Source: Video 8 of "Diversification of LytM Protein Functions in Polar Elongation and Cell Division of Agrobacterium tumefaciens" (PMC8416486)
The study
The authors delete, deplete or overproduce four LytM-domain proteins, a family linked to bacterial cell wall hydrolysis or its regulation, in this rod-shaped plant pathogen, which normally elongates from a pole. They examine growth, shape, division and viability.

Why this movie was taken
It combines loss of two LytM factors, EnvC and DipM, whose LytM domains are predicted to be catalytically inactive. The strain carries a deletion of envC, and its only dipM copy is driven by an IPTG-inducible promoter. IPTG was removed and cells were pre-depleted of DipM in liquid for 6 h before filming, then placed without IPTG on a 1.25% LB agarose pad at room temperature (about 23 °C). Imaging is DIC, single panel, with no fluorescent marker; grey levels show relief, not a reporter. One frame every 10 min, 102 frames; the printed clock (apparently days:hours:minutes) runs from 00:00:00 to 00:16:50, counted from the start of filming. Scale bar 2 µm.

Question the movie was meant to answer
How do cells without envC grow, divide and change shape while DipM is being depleted?

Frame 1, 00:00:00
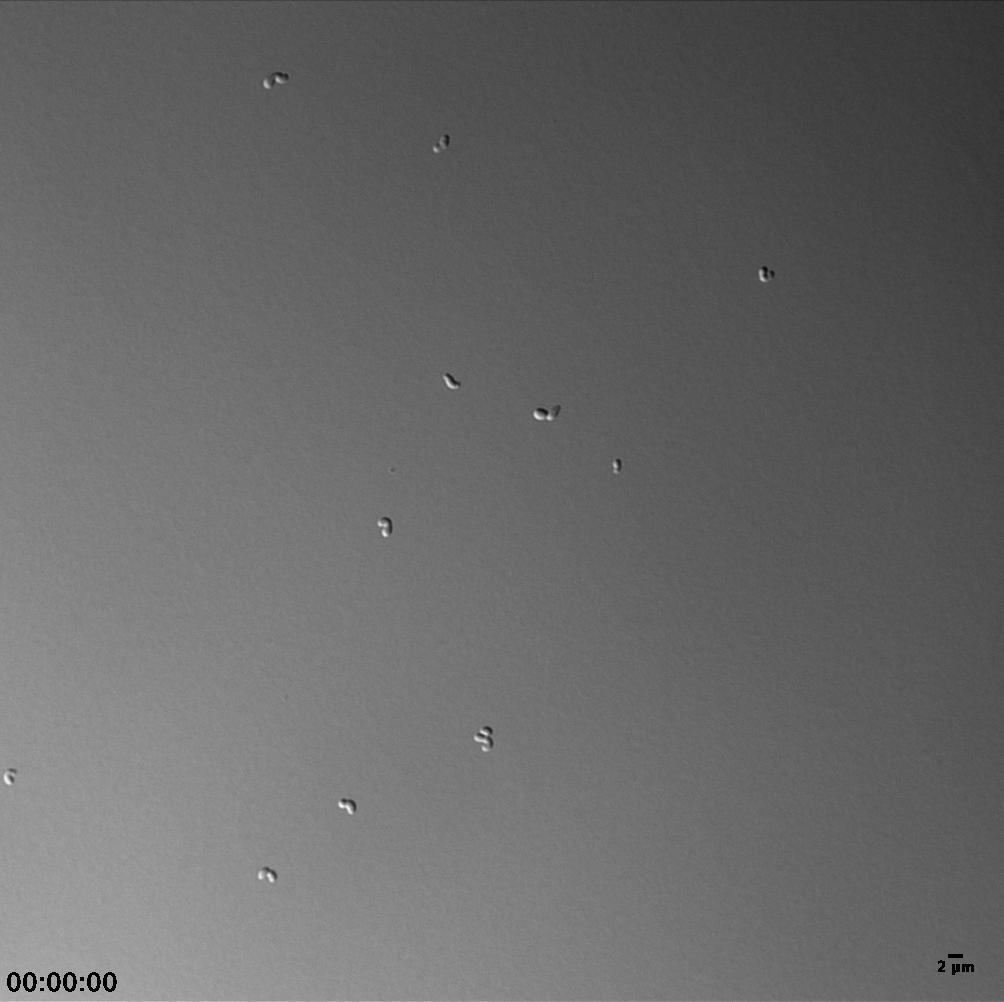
These are *Agrobacterium tumefaciens* cells, rods that normally lengthen by inserting new peptidoglycan at one pole, then shift wall synthesis to midcell, where FtsZ and its partners build the septum. For daughters to part, enzymes must also cut the wall they share. In other bacteria, catalytically inactive LytM proteins control that cutting: EnvC switches on amidases in *E. coli*, and DipM regulates wall hydrolases in *Caulobacter*. Here EnvC is absent, and without IPTG the remaining DipM should be diluted by growth and lost through turnover. The movie therefore asks whether cells can still elongate, constrict and separate when both regulators are missing.

The cells have already had 6 h of depletion, so this is not an untreated baseline. About eleven single cells or small groups lie well apart, most only about 2–3 µm long. Many are not straight rods but bent or lobed, with notches between rounded parts, and one group near the bottom of the field contains several lobes packed together. This probably reflects misplaced wall growth or constrictions that began without finishing, but DIC relief cannot show whether neighbouring lobes share cytoplasm or are separate cells touching. The cells look intact, with no obvious lysis; growth cannot be judged from one frame.

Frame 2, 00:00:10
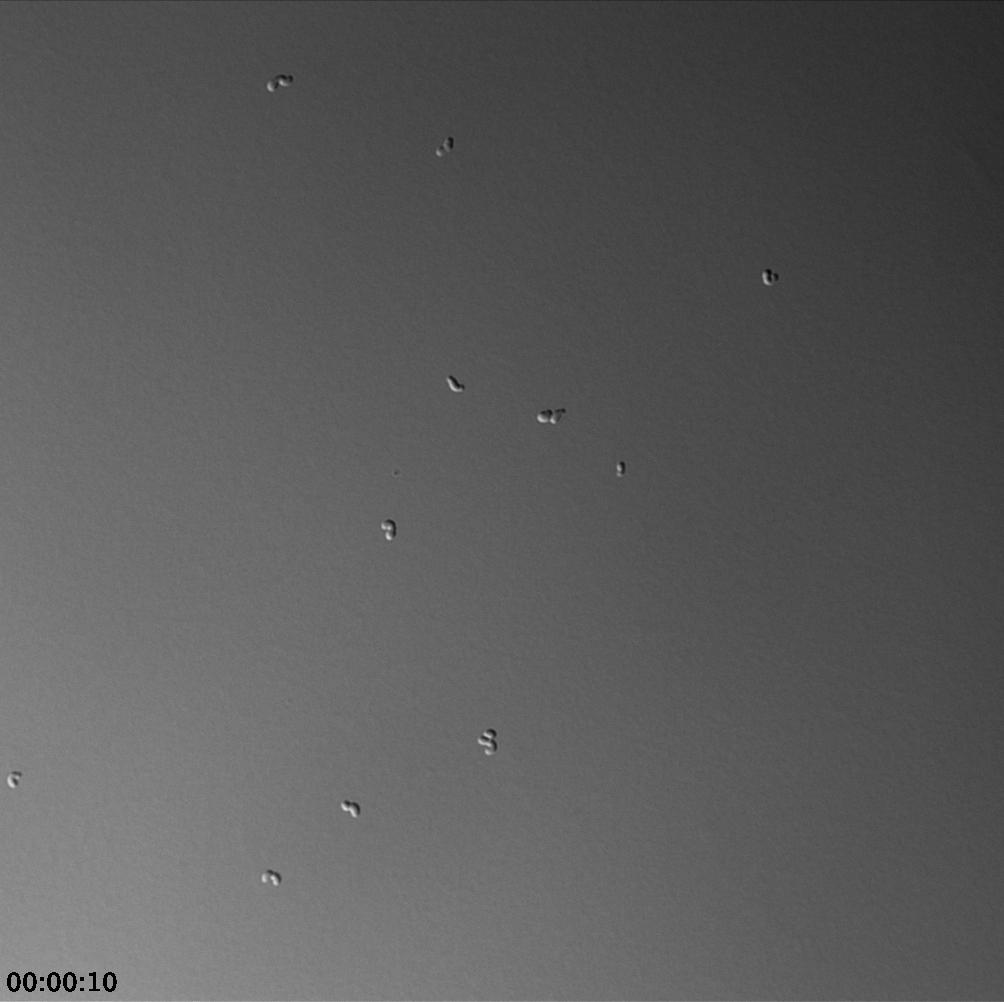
The cells do not visibly grow, divide or lyse over these ten minutes. The same single cells and lobed groups remain, their bends and notches essentially unchanged, and all have moved together by about half a micrometre. That shared shift is the pad or stage drifting, not motility.

The stillness does not show that wall synthesis has stopped. Wild-type *A. tumefaciens* probably needs a few hours to double at this temperature, so a 2–3 µm cell would add only about 0.1 µm in this time, near the limit of what can be resolved here. The cells may also be pausing as they adapt from liquid to agarose. No notch clearly deepens or opens into a separation, so any constriction under way is slow or stalled, and one interval cannot tell which. The persistent relief suggests that the cells are still turgid and their envelopes intact, despite the earlier DipM depletion.

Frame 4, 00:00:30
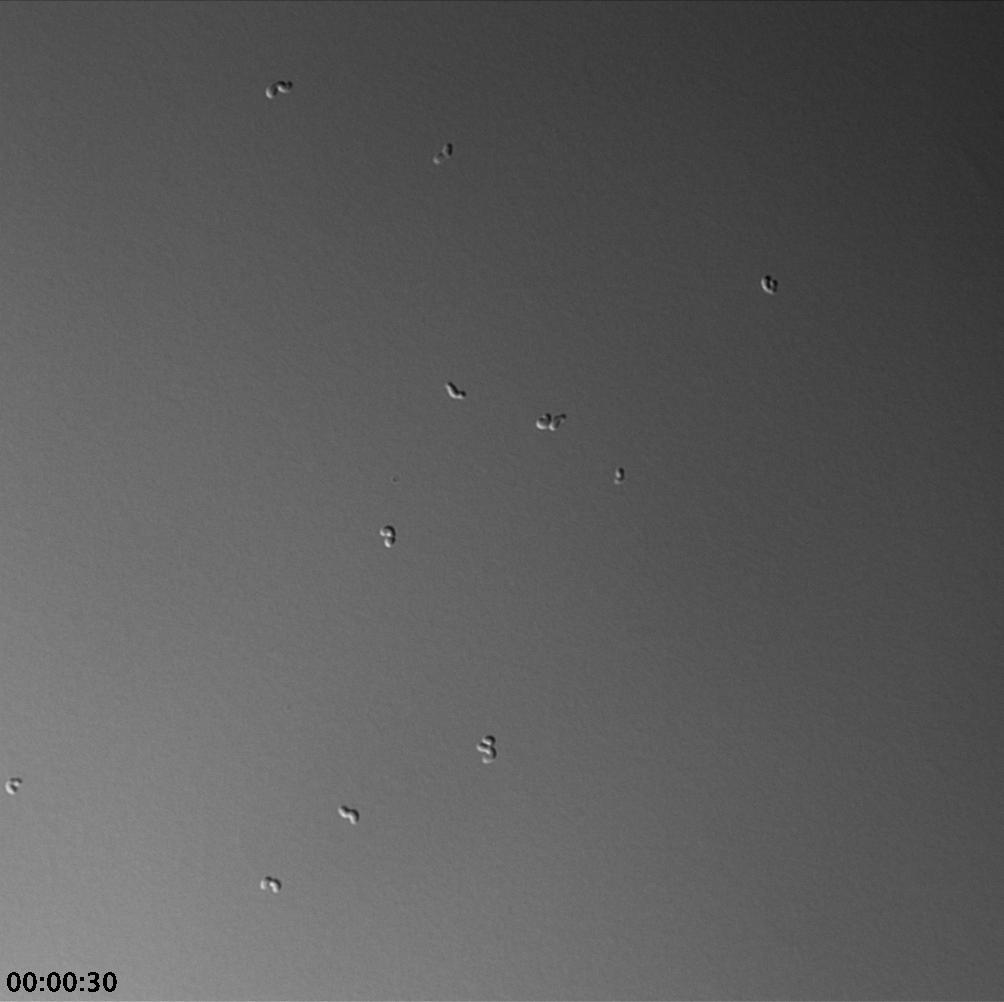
The cells are already growing 30 min into filming. Over these 20 min the area covered by every cell or group rises, by about 6–14% and by roughly 10% overall, and single bent cells lengthen by a few tenths of a micrometre. Shared drift and a focus change are poor explanations, because all the groups enlarge together and their outlines stay equally sharp. Wall synthesis has therefore been running since soon after the cells reached the agarose, despite missing EnvC and reduced DipM.

The new wall adds to the existing bent shapes instead of straightening them. The group of two bodies just right of mid-field gains a lobe, and the small cell beyond it shows a second rounded part, while the rounded pair near mid-field keeps its notch. The lobes neither relax into rods nor come apart, so their shape is probably held by the peptidoglycan itself. No cell has burst. Whether the notches are stalled divisions or finished septa awaiting separation remains open.

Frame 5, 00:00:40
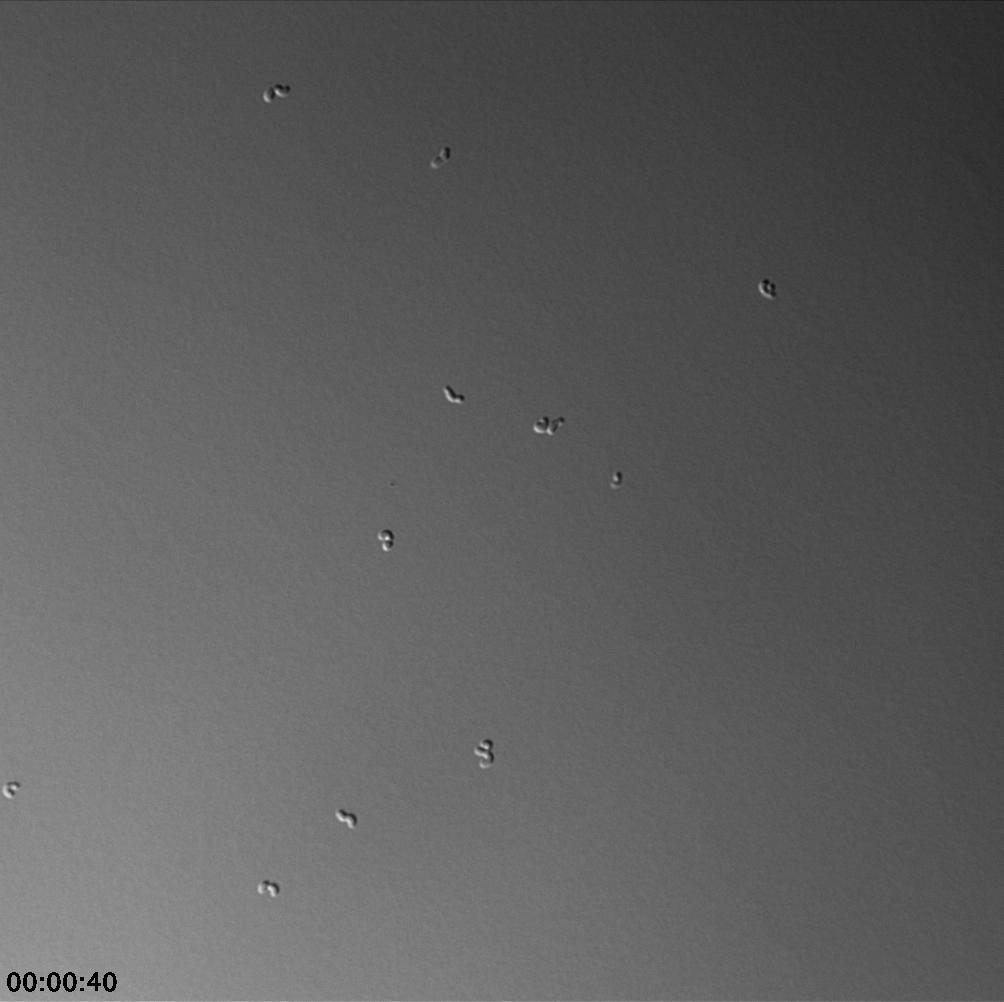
The cells keep growing, adding a further 5% or so to their covered area in ten minutes, and none has divided or burst. Each bent cell and lobed group keeps its general arrangement while all shift together by drift. The lobes of the multi-lobed group and of the rounded pair near mid-field stay in contact as they enlarge, so new wall is being added without daughters coming apart.

The cell in the upper part of the field keeps a waist between two halves, as it has since the start. How deep that waist looks varies slightly with relief, so a gap in one frame should not be counted as separation here; its persistence makes it a real constriction.

The persistent contacts fit the delayed wall cutting expected without EnvC and with little DipM, but 40 min is only a fraction of a cell cycle at this temperature, so normal cells might also show no separation yet.

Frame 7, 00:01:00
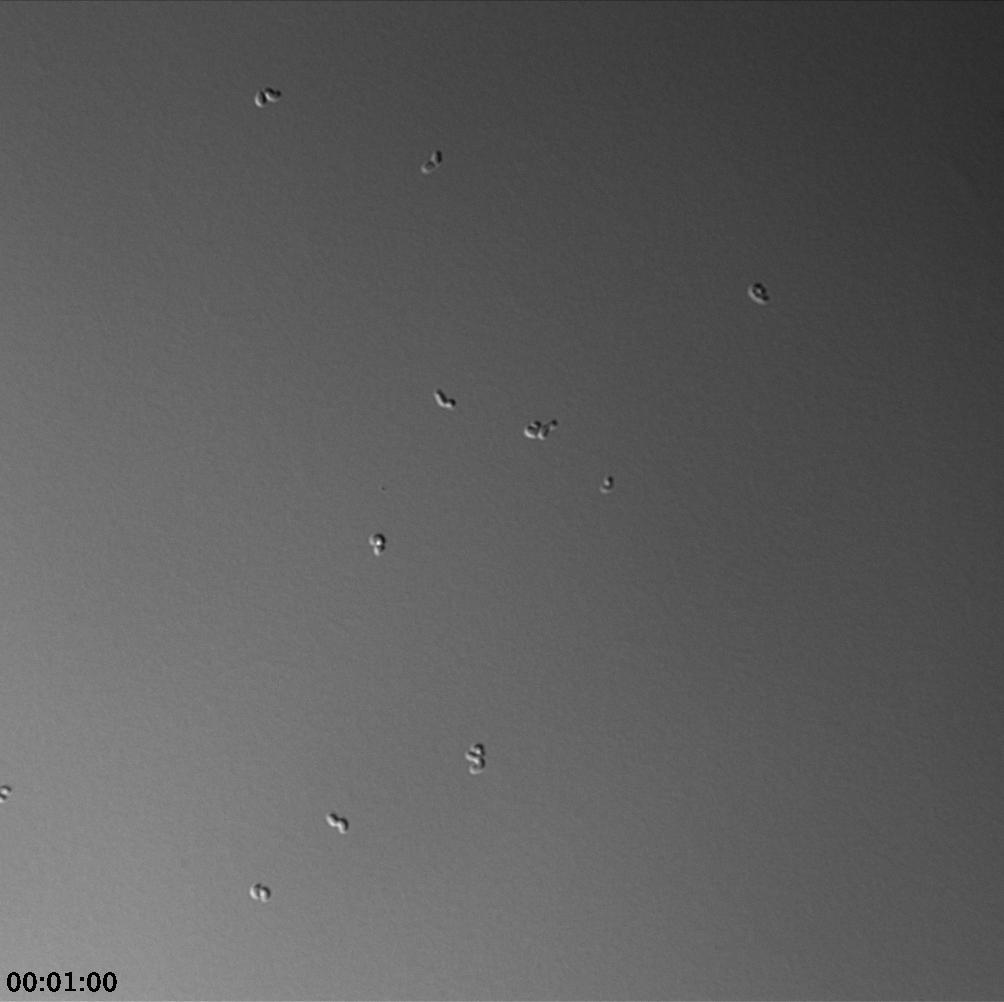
The cells have grown clearly by 1 h: they now cover about a quarter more area than at the start, some 8% of it added in these 20 min. None has separated or lysed, so wall synthesis is running ahead of daughter release. The whole field shares one drift, which is carrying the cell at the left edge out of view.

In the rounded pair near mid-field, the upper lobe is becoming broader and rounder than the lower, whereas they were closer in size at 40 min. The change builds over two intervals, so it is probably growth concentrated in one lobe. The lobe could be a bent cell lengthening around itself, or it could be swelling where misregulated hydrolysis has weakened the wall; DIC relief cannot yet tell these apart.

The lobes remain attached, still consistent with impaired separation, but one hour is too short to tell that from a normal slow cell cycle.

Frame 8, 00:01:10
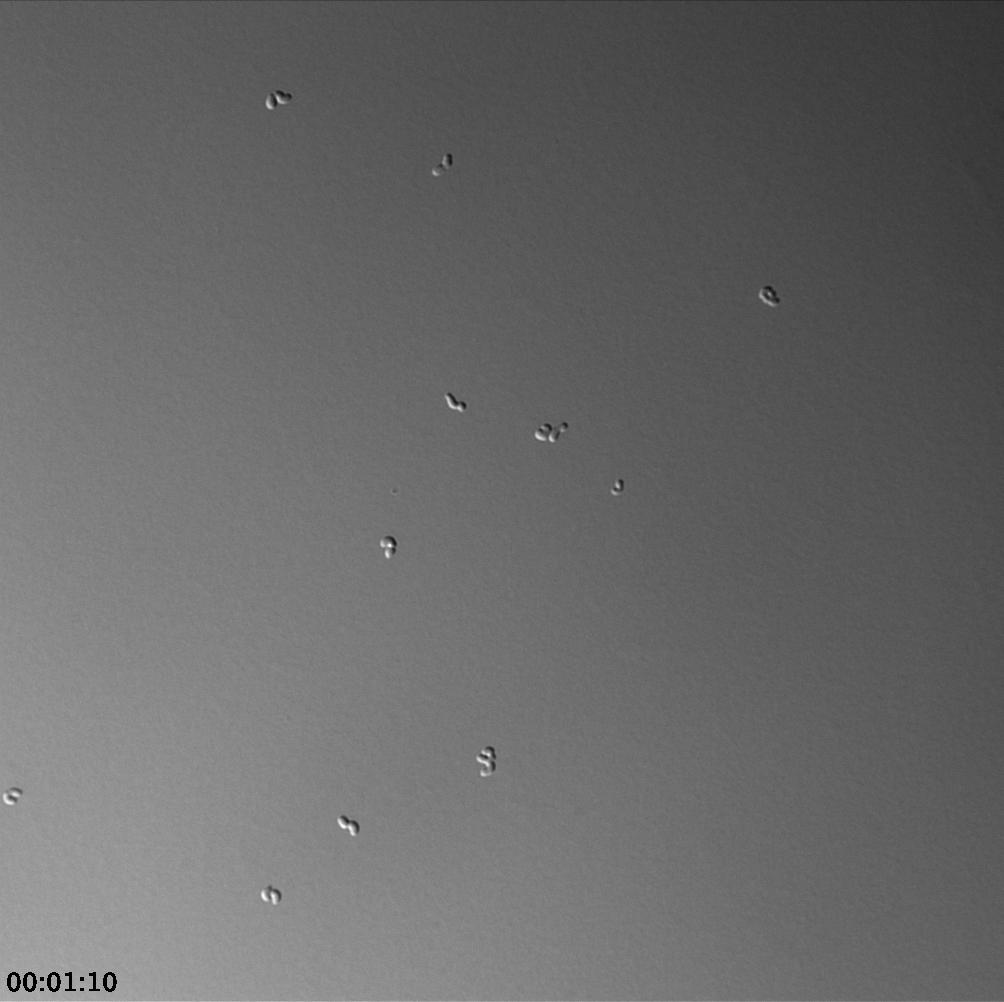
The cells show no resolvable growth over these ten minutes, though they remain nearly a quarter larger in area than at the start; one interval of this length adds only a few per cent, within the range of a small focus change. None has divided or lysed, and every lobed group keeps its contacts. The drift has reversed, bringing the cell at the left edge back into view as an intact two-lobed body, so its earlier disappearance was only stage or pad movement.

In the rounded pair near mid-field, the upper lobe stays broader than the lower but does not widen further. The persistence makes a real size difference more plausible. Unequal daughters from an off-centre constriction, or growth confined to one lobe, could each produce it; active swelling is unproven.

The cell in the upper part of the field still looks nearly split at its middle. The persistent waist is probably a real constriction rather than a new separation. Its two halves stay aligned and close together, so whether they still share wall or cytoplasm remains unresolved.

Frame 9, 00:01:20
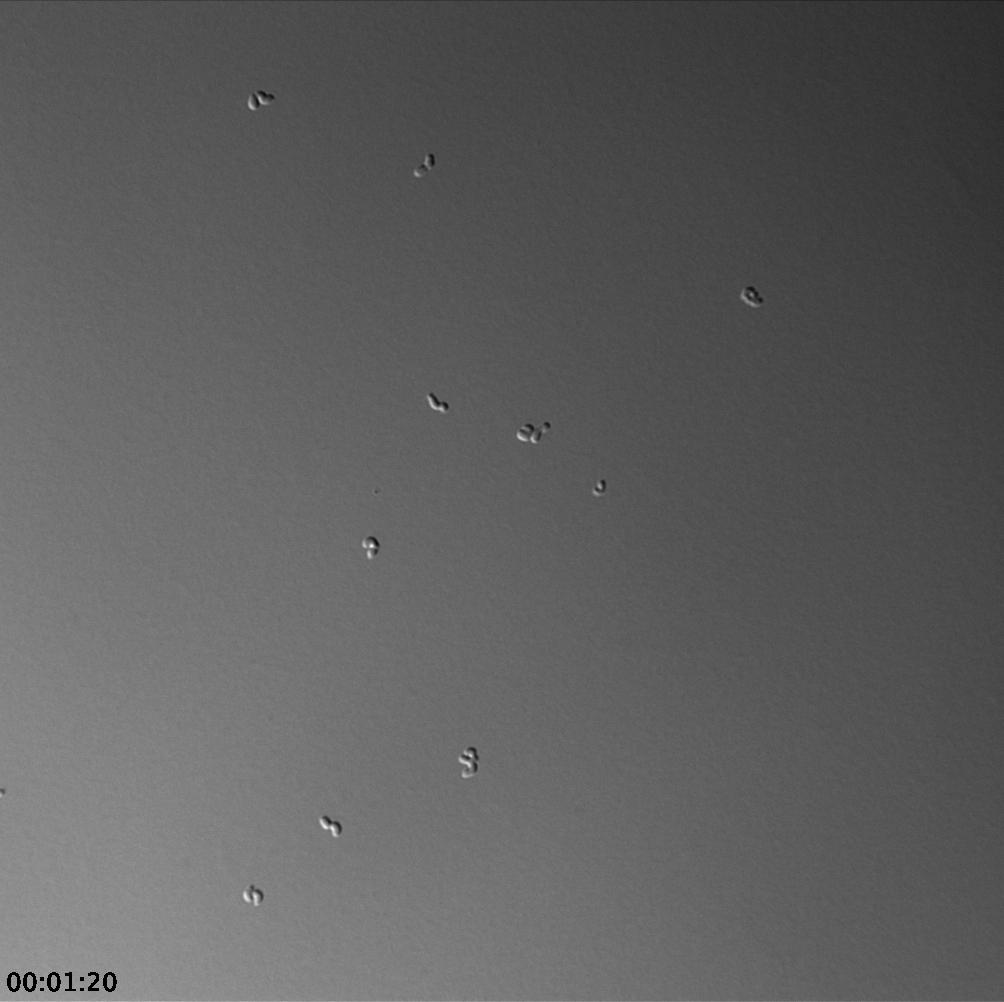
The cells continue to grow slowly, adding about 3% to their area in ten minutes and standing some 27% above their starting size at 80 min, with no separation or lysis. Drift accounts for the shared movement and has carried most of the left-edge cell out of view, so it was not lost to lysis.

In the rounded pair near mid-field, the upper lobe remains domed and clearly broader than the lower, without further widening that I can resolve. The lobe's smooth, intact outline suggests its wall is bearing turgor, even if hydrolysis there is misregulated.

The upper cell keeps its deep midcell waist with its halves still aligned, which supports a real constriction over a focus artefact. In the group right of centre, one cell's small rounded end has grown more distinct from its body over the first 80 min. That could be a constriction far off-centre, yielding a very small compartment, or a narrow new growth tip.

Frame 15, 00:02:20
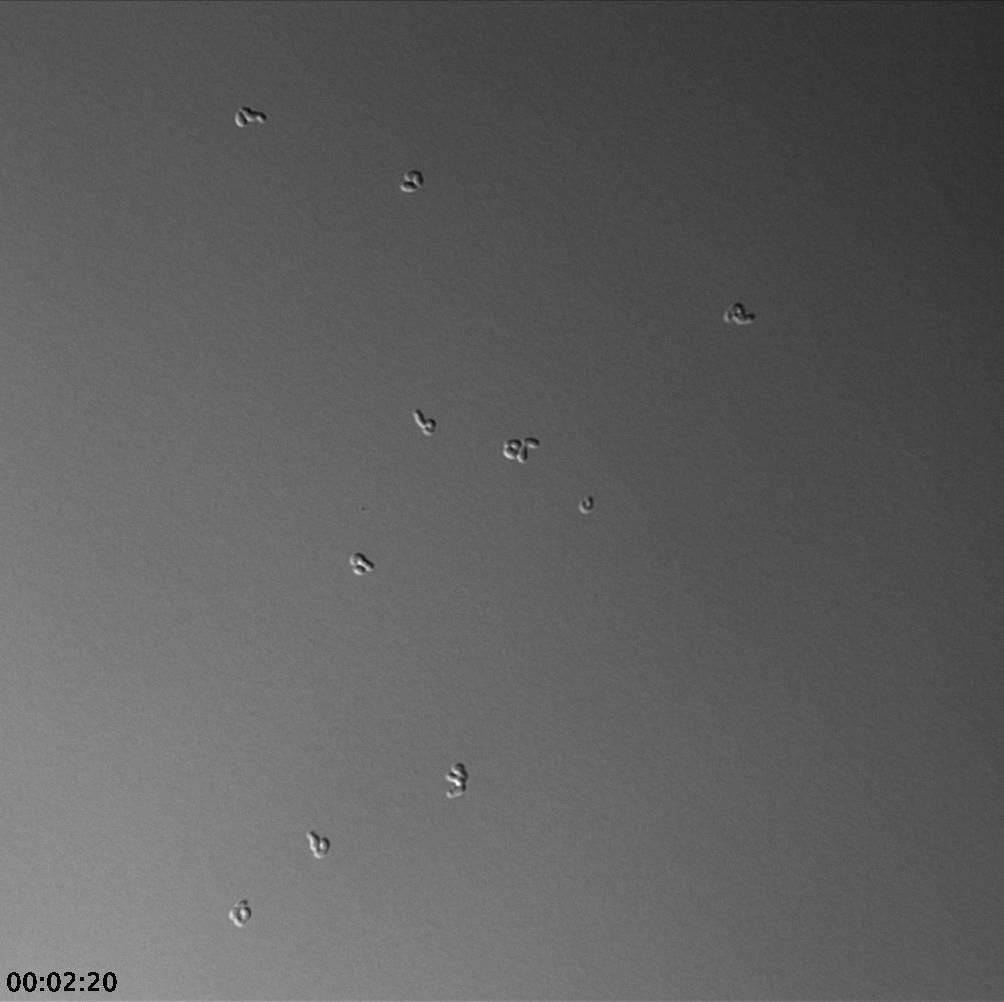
The cells keep growing, adding about a quarter to their area in this hour, and now rearrange as well. In the group right of centre, the small rounded end has become a short rod lying at an angle to its neighbour. The upper-right group has put out an arm, so wall synthesis continues despite the missing EnvC and low DipM.

Three notched cells change from end-to-end to folded, more side-by-side arrangements. In the mid-field pair the change is abrupt: between 1 h 30 min and 1 h 40 min the two bodies swing from end-to-end to lying parallel. The lower pair folds over about 20 min around 1 h 50 min, and the upper cell over a similar period. Rigid rods sharing a continuous wall could not easily fold like this, so their junctions have probably become hinges, with at least partly cut septa. Sudden movement fits growth stress released as part of the shared wall gives way. Yet the bodies stay in contact, by tethering or simple crowding.

The mid-field pair's earlier dome was probably a bent rod seen before it swung flat, not swelling. No lysis is visible.

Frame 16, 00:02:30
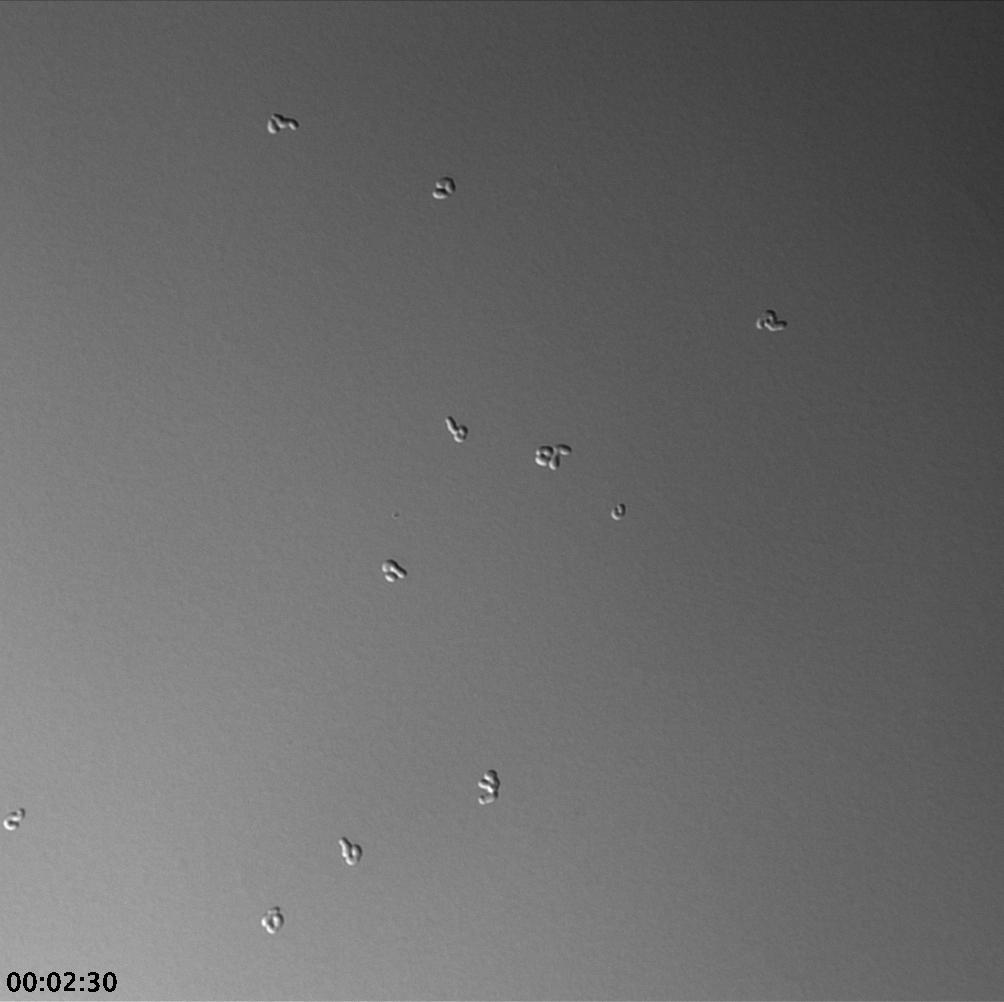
The cells hold the arrangements they had reached by 2 h 20 min, with no resolvable growth, separation or lysis in these ten minutes. The folded pairs and angled rods survive a large shared drift unchanged, which supports real rearrangement over a passing focus effect.

That drift brings the left-edge cell back into view, intact, as a curved body with a narrower lobe at one end. It was two-lobed when last fully seen, so it has probably kept its constriction without parting, although its absence hides what happened in between.

Several groups, including the upper-left one and the one near the bottom of the field, share this form: a narrow arm beside a broader, rounded body. The arm may be a daughter elongating from its pole while still attached. It could also be a branch from one continuous cell, if wall synthesis has begun at an extra site, so my earlier hinge interpretation is not the only one.

